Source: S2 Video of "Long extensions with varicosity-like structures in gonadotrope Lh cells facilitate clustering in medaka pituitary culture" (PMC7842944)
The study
The authors use the transgenic medaka line tg(lhb:hrGfpII), in which Gfp is driven by the lhb promoter, to examine the shape of Lh cells in the intact pituitary and in dissociated primary culture, and to follow how the cells behave and relate to their neighbours in culture.

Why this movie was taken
It records untreated primary culture from the time of seeding, showing all cells and not only the labelled ones. Pituitaries from one-year-old females were dissociated with trypsin and plated on poly-L-lysine-coated glass; dissociation may be incomplete, so some cells may start in groups. Single panel: planar confocal projections of Gfp (green, Lh cells) merged with the transmitted-light image (grey). Cells without green are non-Lh cells, whose type was not identified. One frame every 3 min, 351 frames; the printed clock runs from 0:00:00 to about 17:33 h. Scale bar 10 µm.

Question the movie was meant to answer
How do Lh cells and non-Lh cells change in shape, position and relation to one another after seeding, and do the two groups differ?

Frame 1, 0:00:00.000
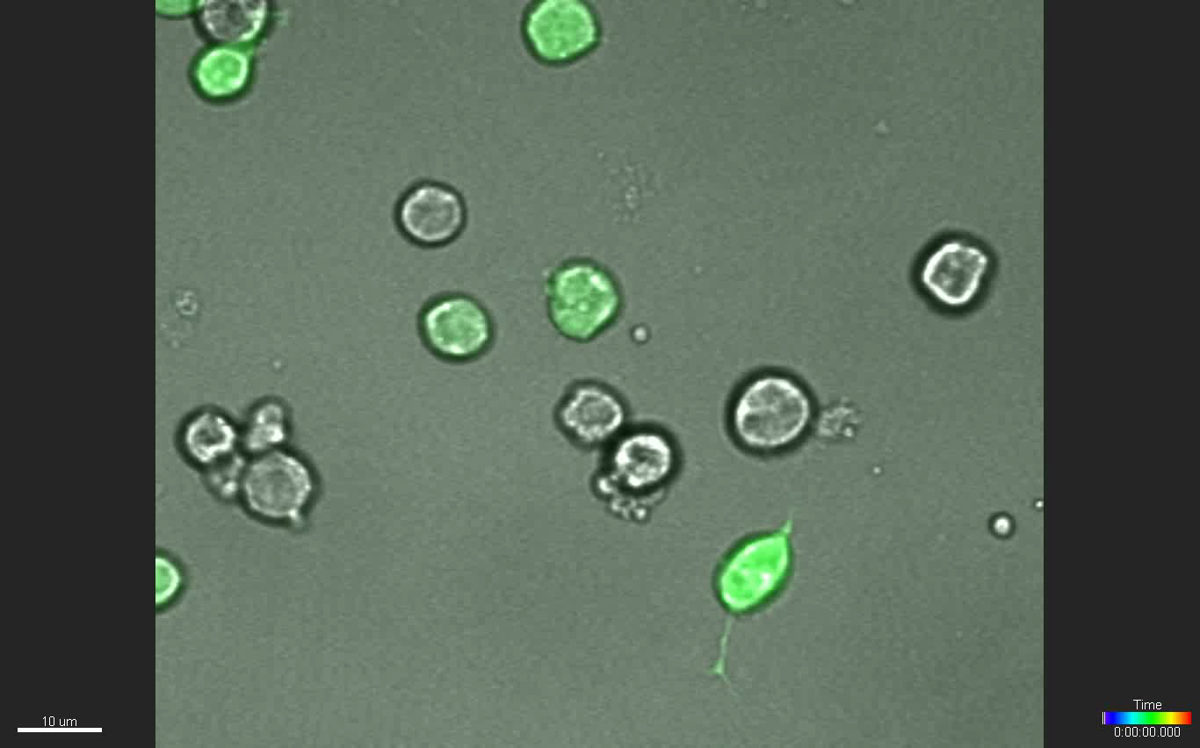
Lh gonadotropes are endocrine cells of the anterior pituitary that secrete luteinizing hormone, chiefly under the control of brain gonadotropin-releasing hormone, and so drive gonadal steroid production and ovulation. In the intact teleost gland they sit in contact with one another, with other endocrine cells, and near nerve endings and vessels. Trypsin has stripped away that setting by cutting adhesion proteins and matrix, so the experiment asks what shape and contacts the cells rebuild by themselves on poly-L-lysine, which holds them by charge rather than by a specific adhesion ligand. Gfp reports lhb promoter activity and fills the cytoplasm, so it also outlines fine processes.

At the start, most cells of both kinds are rounded, about 7–9 µm across, and well separated, as expected when cortical tension outweighs weak substrate adhesion. One Lh cell is the exception: it is spindle-shaped, with a short pointed extension at one pole and a thin process about 7 µm long with a widened tip at the other. This process either survived dissociation or grew very soon after plating. One Lh cell touches a non-Lh cell, and some non-Lh cells sit in small groups, probably through incomplete dissociation. A few of these bear blebs or adhering fragments, perhaps from damage.

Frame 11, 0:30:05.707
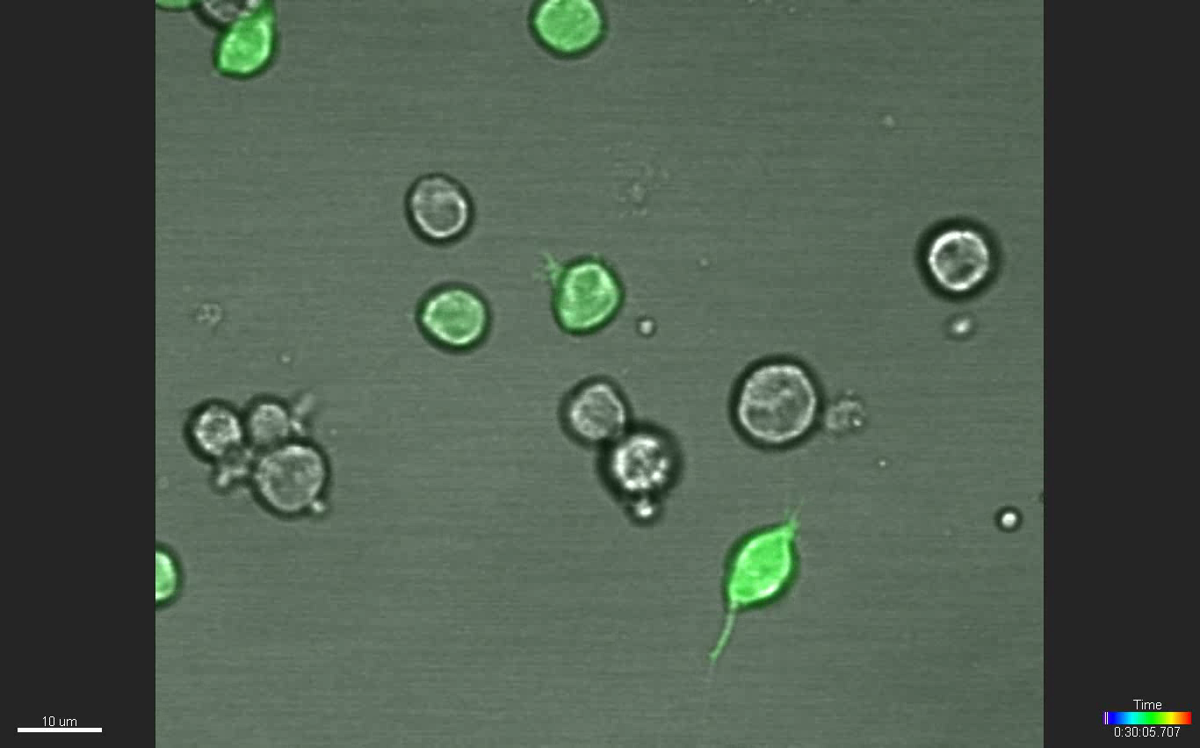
The first Lh cells begin to polarise, while most non-Lh cells stay round. The central Lh cell keeps putting out and withdrawing fine spikes, and by 30 min holds a small branched protrusion on one side. This is probably local actin polymerisation pushing out filopodia that probe for adhesion. The Lh cell beside a non-Lh cell keeps that contact and changes from round to tapered and angular, as though pulled between its neighbour and the glass. The spindle-shaped Lh cell keeps both processes but remodels them: the longer one shifts direction and loses its widened tip, so these are active structures, not just relics of dissociation. Other Lh cells remain round.

In the non-Lh pair, the coarsely granular, blebbed cell separates within 6 min and is touching its partner again by 24 min. With no visible process pulling it back, it is probably loosely attached and drifting or rolling. The non-Lh cluster is restless too. A beaded projection stands out at 9 min and is gone by 15 min, probably a bleb or loose membrane. A finer, forked projection then appears at 24 min and part of it is still there at 30 min, so at least one non-Lh cell may also be starting to probe.

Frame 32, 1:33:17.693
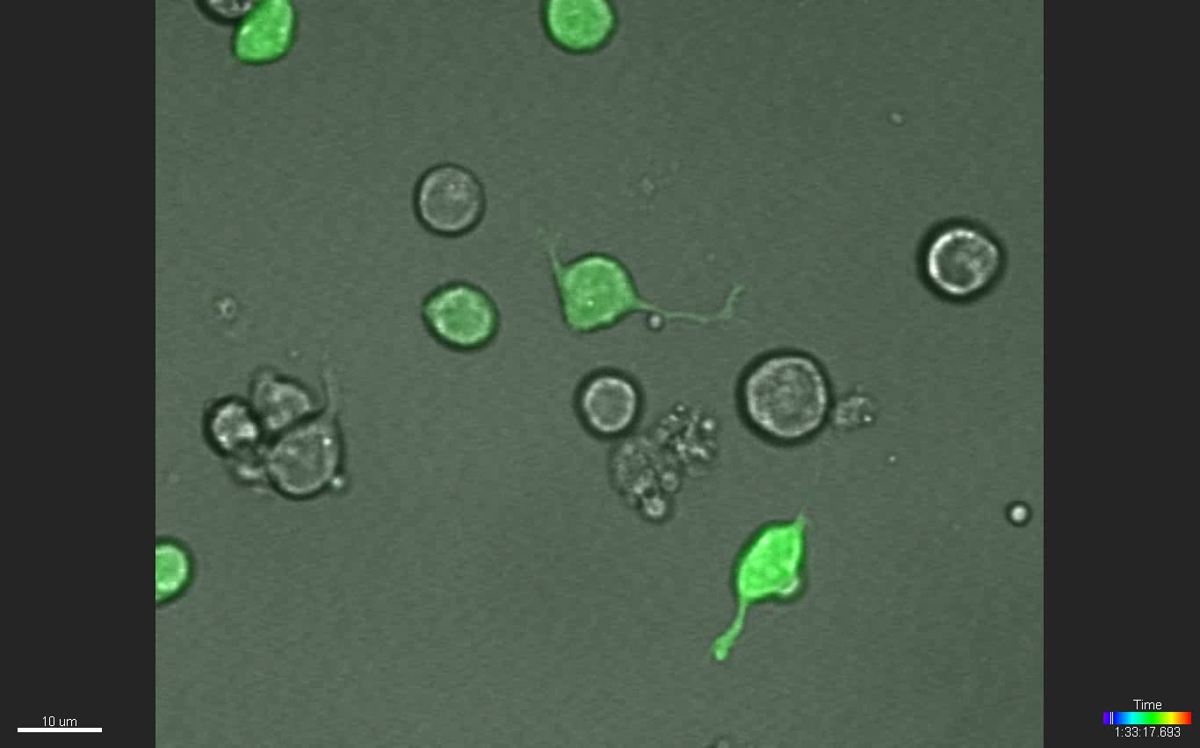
The central Lh cell now becomes clearly polarised by extending a long process. Short, faint filaments flicker on that side from about 0:39, one persists from 0:51, and it reaches roughly 12 µm by 1:00. It then lengthens only slightly, to about 15 µm along its bent path, while the tip bends and forks. Brief probes followed by fast outgrowth and tip remodelling suggest actin-driven exploration, perhaps later stabilised by microtubules. The earlier protrusion on the opposite side shrinks, then regrows as a second process. The spindle-shaped Lh cell thickens its long process, which ends in a bulb, and forms a bleb on the cell body. From about 1:00 its short pole also sends a faint thread toward the large non-Lh cell, without lasting contact.

The granular non-Lh cell dies. It is still refractile and drifting at 1:06, but by 1:09 it has lost its bright edge and opened into vesicles, which then disperse. Collapse within one 3-min frame suggests membrane rupture, probably after dissociation damage or late apoptosis.

Isolated non-Lh cells stay round. The largest non-Lh cell of the cluster bears a fine process of its own from about 0:48, longer and wavering by 1:33, so outgrowth is not exclusive to Lh cells.

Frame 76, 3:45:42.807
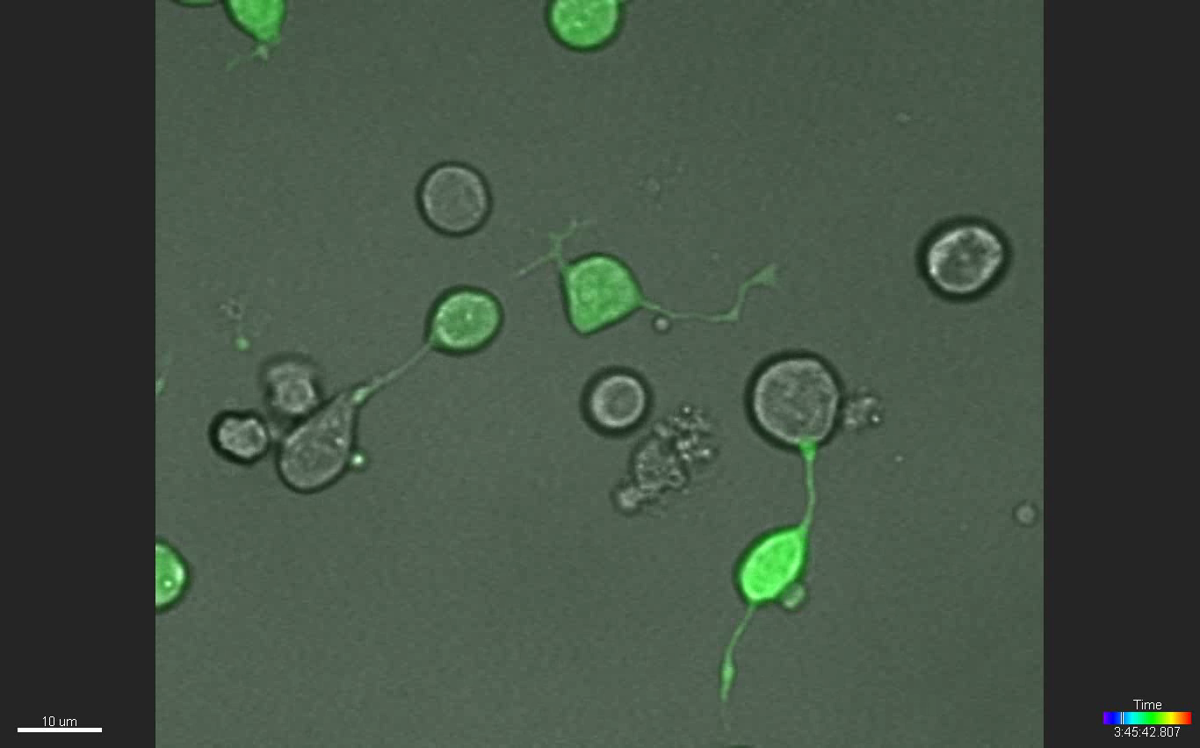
Lh cells now use their processes to make contact with non-Lh cells. A previously round Lh cell shows a short spike from about 2:03, withdraws and renews it, and by 3:00 a thread about 12 µm long bridges to the non-Lh cluster. The non-Lh cell there had carried its own thin process, and the Lh thread meets it at that same corner. By 3:45 the bridge is thicker, with a Gfp-filled swelling at its far end, and the contacted non-Lh cell has become teardrop-shaped, tapering toward it. This suggests adhesion under tension, though the non-Lh cell's own extension may contribute.

The spindle-shaped Lh cell reaches toward the large non-Lh cell at 1:54, withdraws by 2:18, and tries again. By 3:30 it is attached, and by 3:45 its process ends in a widened foot against that cell. A side branch from the central Lh cell touches the same target from about 2:27 to 3:06, then retracts within minutes. The Lh cell at the edge beside a non-Lh cell also extends a branched process. Contacts are thus probably found by repeated probing, with only some strengthened, perhaps through cadherins. This movie does not report signals, but in a calcium recording from the same study Ca2+ rises along an Lh extension, so such processes can carry them.

Isolated non-Lh cells remain largely rounded.

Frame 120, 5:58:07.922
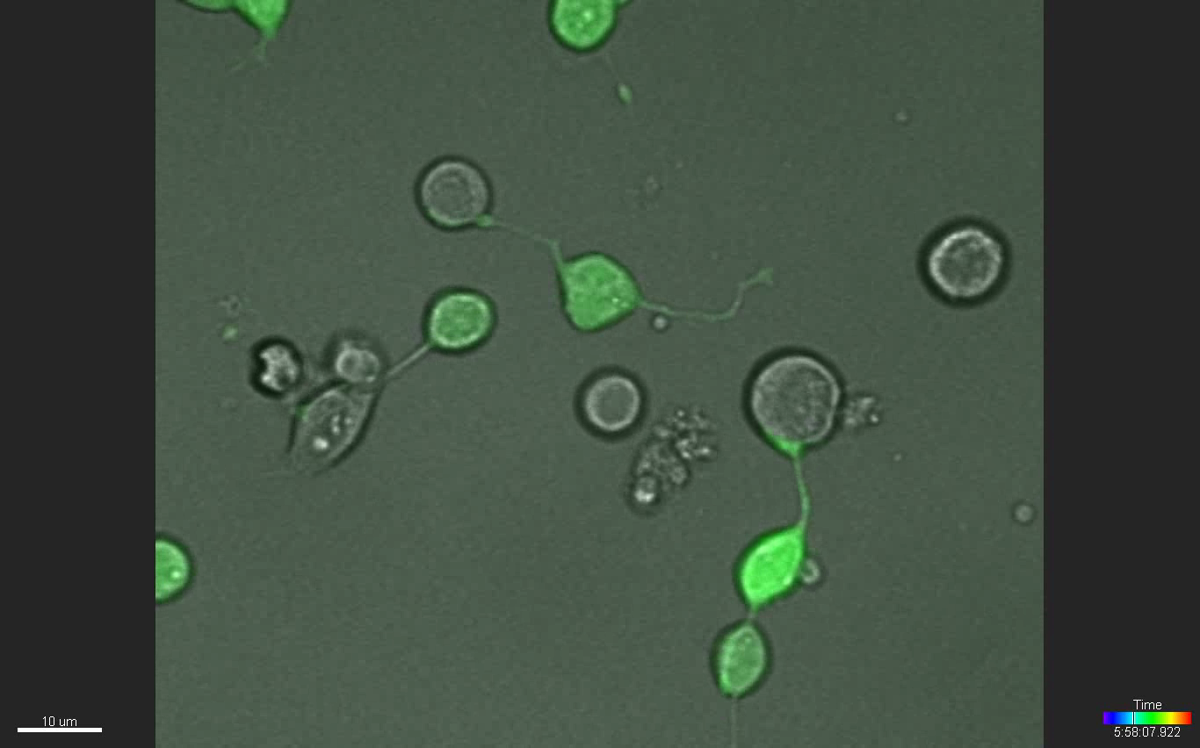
Lh cells now link to each other as well as to non-Lh cells. By 4:07, the free process of the spindle-shaped Lh cell meets a second Lh cell coming into view. From about 4:30 the newcomer advances roughly 12 µm and the process between them shortens almost to nothing, while the spindle cell stays put, anchored by a foot that spreads over the large non-Lh cell. The newcomer trails a thin thread behind it. Actomyosin contraction of the process probably reels the partner in, but active crawling by the newcomer is also possible.

The central Lh cell reaches a round, isolated non-Lh cell by 4:00 and keeps the contact, losing its other branches on that side. The target stays round, suggesting little pull. Another Lh cell grows a thread with a swollen tip.

In the cluster, the teardrop-shaped non-Lh cell flattens and grows fine fibres at its far pole, so non-Lh cells can spread too. The Lh process attached to it does not stop at the junction: around 5:05–5:20 its Gfp-filled end creeps along the cell's flank to the opposite side, widening the hold. A separate Gfp-bearing particle passes along the cell edge, then lies within its outline; it may be engulfed debris or a fragment carried over the surface.

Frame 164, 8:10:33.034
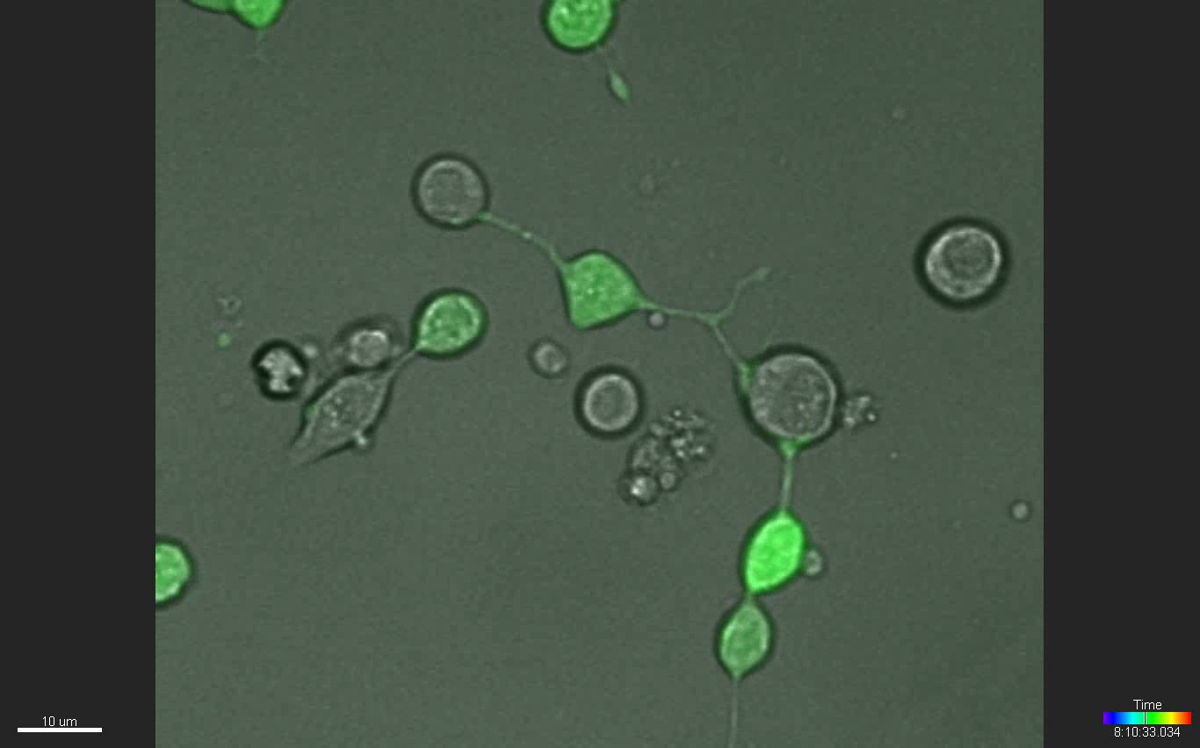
The spindle-shaped and central Lh cells now link their processes across the surface of the large non-Lh cell. A faint side branch leaves the central cell's process by about 6:37, while the spindle cell's foot spreads up the same flank toward it. The companion Gfp-only view of this field shows that the foot had been sending thin filaments round the non-Lh cell since about 5:46, so probing comes from both Lh cells. They meet by 6:40–6:52 and the join thickens by 7:00. The brighter Gfp of the spindle cell fills the bond. The parent process, previously curved, is pulled into an angular fork, which suggests that the attachment carries tension.

After about 7:15 the bright foot divides into a pad near the fork and its original base. By 8:10 the stretch between looks empty here, but in the Gfp-only view a thin strand still joins them round the non-Lh cell, so the Lh cells probably remain in contact while both hold it. Overlap cannot be told from true contact. The spindle cell and its Lh partner shift about 2 µm toward it, consistent with contraction.

In the cluster, the non-Lh cell briefly becomes ovoid, then spindle-shaped, as its Lh bridge shortens. The Gfp particle is at the cell's edge again from about 7:10, which favours carriage over the surface rather than lasting engulfment. Isolated non-Lh cells remain round.

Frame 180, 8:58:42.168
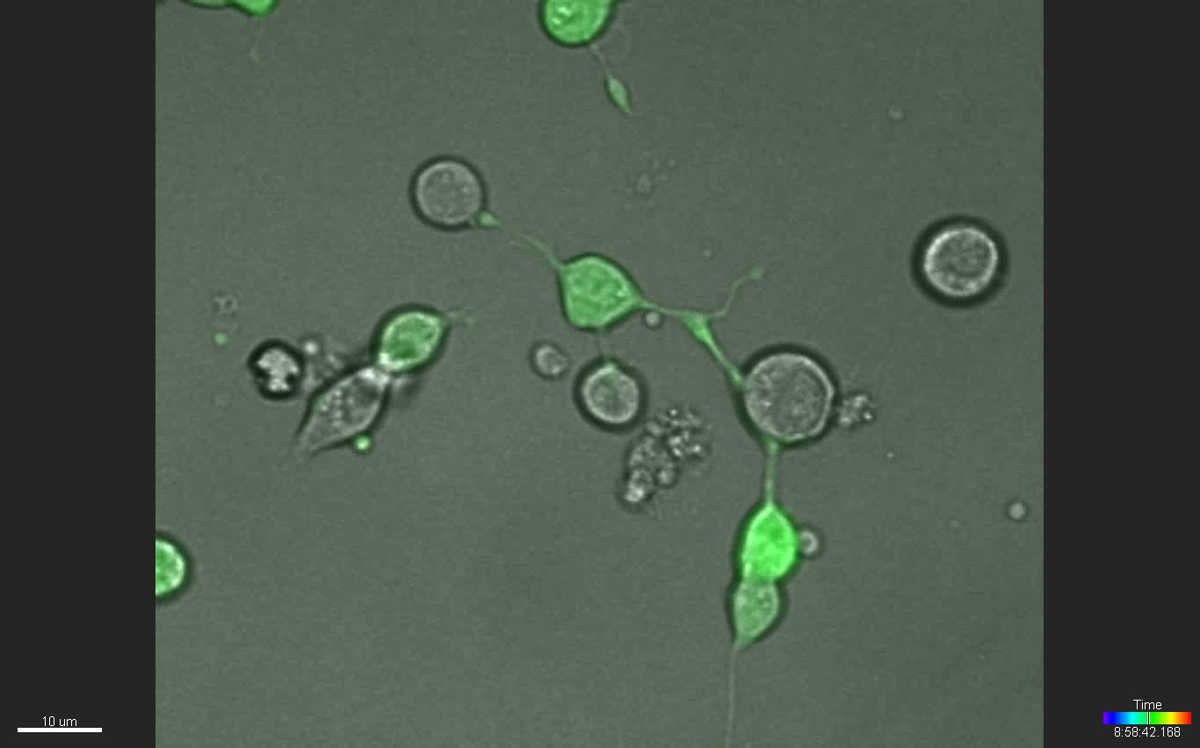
Lh cells now turn process-mediated links into direct body contacts, while still seeking new partners. In the cluster, the bridge to the spindle-shaped non-Lh cell shortens until, by 8:49, the Lh cell lies against it, having moved about 5 µm. Actomyosin contraction along the process, whose end lies on the non-Lh cell's flank, would explain this, though crawling could contribute. The Lh cell then shows fine spikes at its free pole, so probing continues. The small neighbouring non-Lh cell blebs and is no longer distinct by 8:49; it may be displaced into the refractile junction. The two linked Lh cells also close up, body to body.

The central Lh cell gains a third non-Lh partner: nothing is visible at 8:43, but by 8:46 a roughly 4 µm process reaches the round cell beside it and soon ends in a Gfp-filled pad, which persists. Rapid actin-driven extension is likely. Its fork toward the large non-Lh cell and the spindle-shaped Lh cell thickens with Gfp-filled cytoplasm, so this link is being reinforced, whereas its opposite process thins to near-invisibility behind a swollen tip, perhaps under strain. The contacted round cells do not visibly spread.

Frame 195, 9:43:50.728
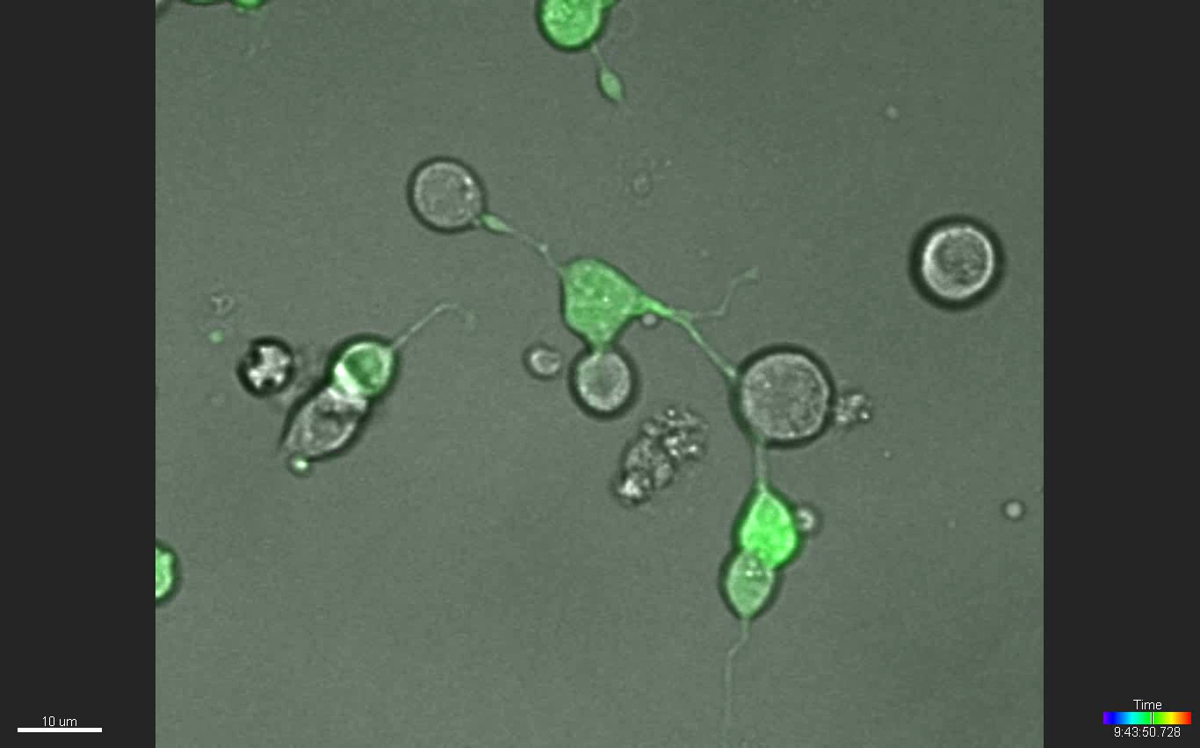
Lh cells keep pulling contacts into direct apposition, and the cluster Lh cell hauls itself further over its non-Lh partner. The central Lh cell's Gfp-filled pad spreads along the flank of the round non-Lh cell from 9:07 to 9:28. By 9:37 the thin process has become a broad cone, bringing cytoplasm against the target, which has shifted just over 1 µm closer by 9:43. Actomyosin shortening probably draws the two together. Cytoplasm also withdraws from the fork toward the cell body, while a narrower strand keeps the link to the spindle-shaped Lh cell.

In the cluster, the Lh cell shifts about 6 µm toward its partner's far pole. Most of this comes while the spindle-shaped non-Lh cell is still lengthening that pole, which stays long until about 9:28 and only then shortens, leaving the cell ovoid. Meanwhile the Lh process lying along the non-Lh flank becomes shorter from the body side. The Lh cell therefore probably reels itself in along its own anchored process, although later retraction of the non-Lh cell may add some pull. The tip of the Lh cell's free process stays put, so that thread lengthens mainly by trailing from an anchored tip, not by new outgrowth. The linked Lh pair moves 2–3 µm toward the large non-Lh cell, trailing a bent thread. The untouched round non-Lh cell stays unchanged.

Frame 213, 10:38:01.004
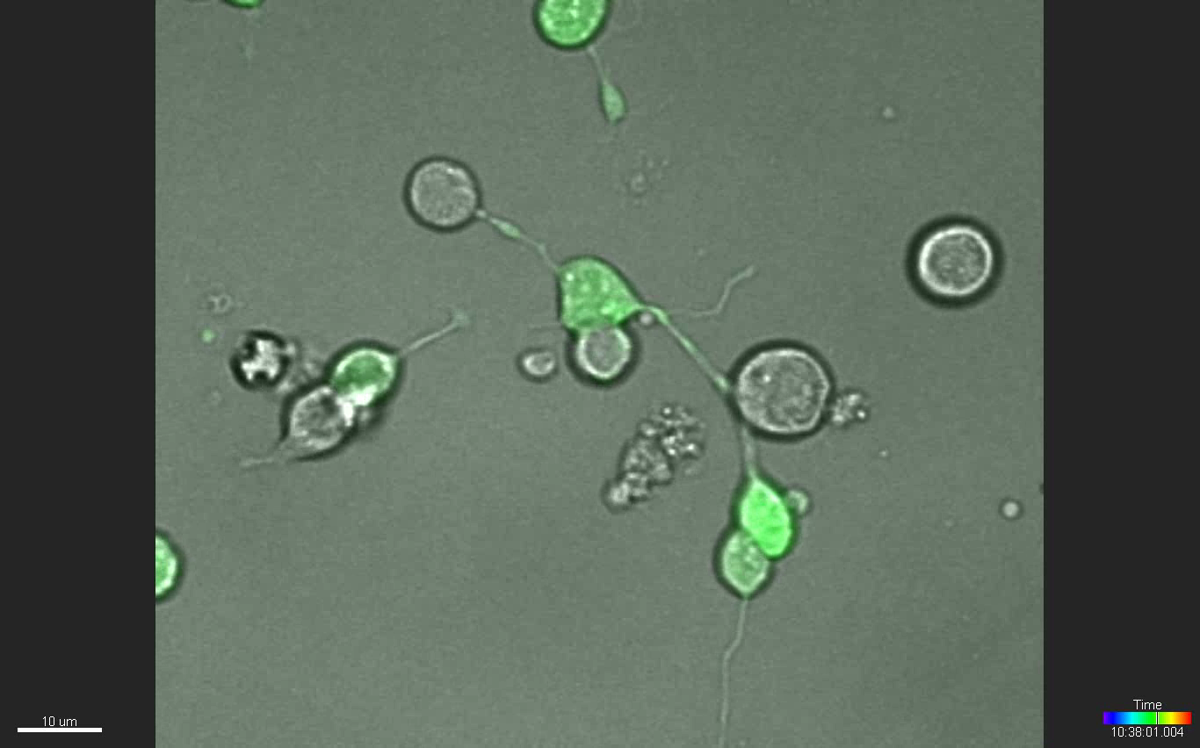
The central Lh cell completes its pull on the round non-Lh cell below it and begins to wrap it: the cone joining them shortens and widens until, by 10:38, the two bodies meet along a broad, flattened interface. From about 10:20 thin Gfp-filled extensions pass round the target, and in the companion Gfp-only view they close into a loop at its rim by 10:38. The target has moved about 3 µm nearer yet stays round, so the Lh cell deforms more than its partner. Actomyosin contraction followed by adhesive spreading over the target would explain this, probably with cadherin-type contacts.

The linked Lh pair also advances 1–2 µm toward the large non-Lh cell. The rear cell moves up partly beside its partner while its trailing thread straightens, as if under tension.

In the cluster, the non-Lh cell that had shortened regrows a far-pole process, visible by 10:01 and finally about 5 µm long, while its body rounds up. Non-Lh outgrowth is thus reversible, at least in this contacted cell. The attached Lh cell's free process loses its hooked tip and ends in a small forked one, so it still probes. Another Lh cell's swollen tip advances about 2 µm, while the isolated non-Lh cell remains round.

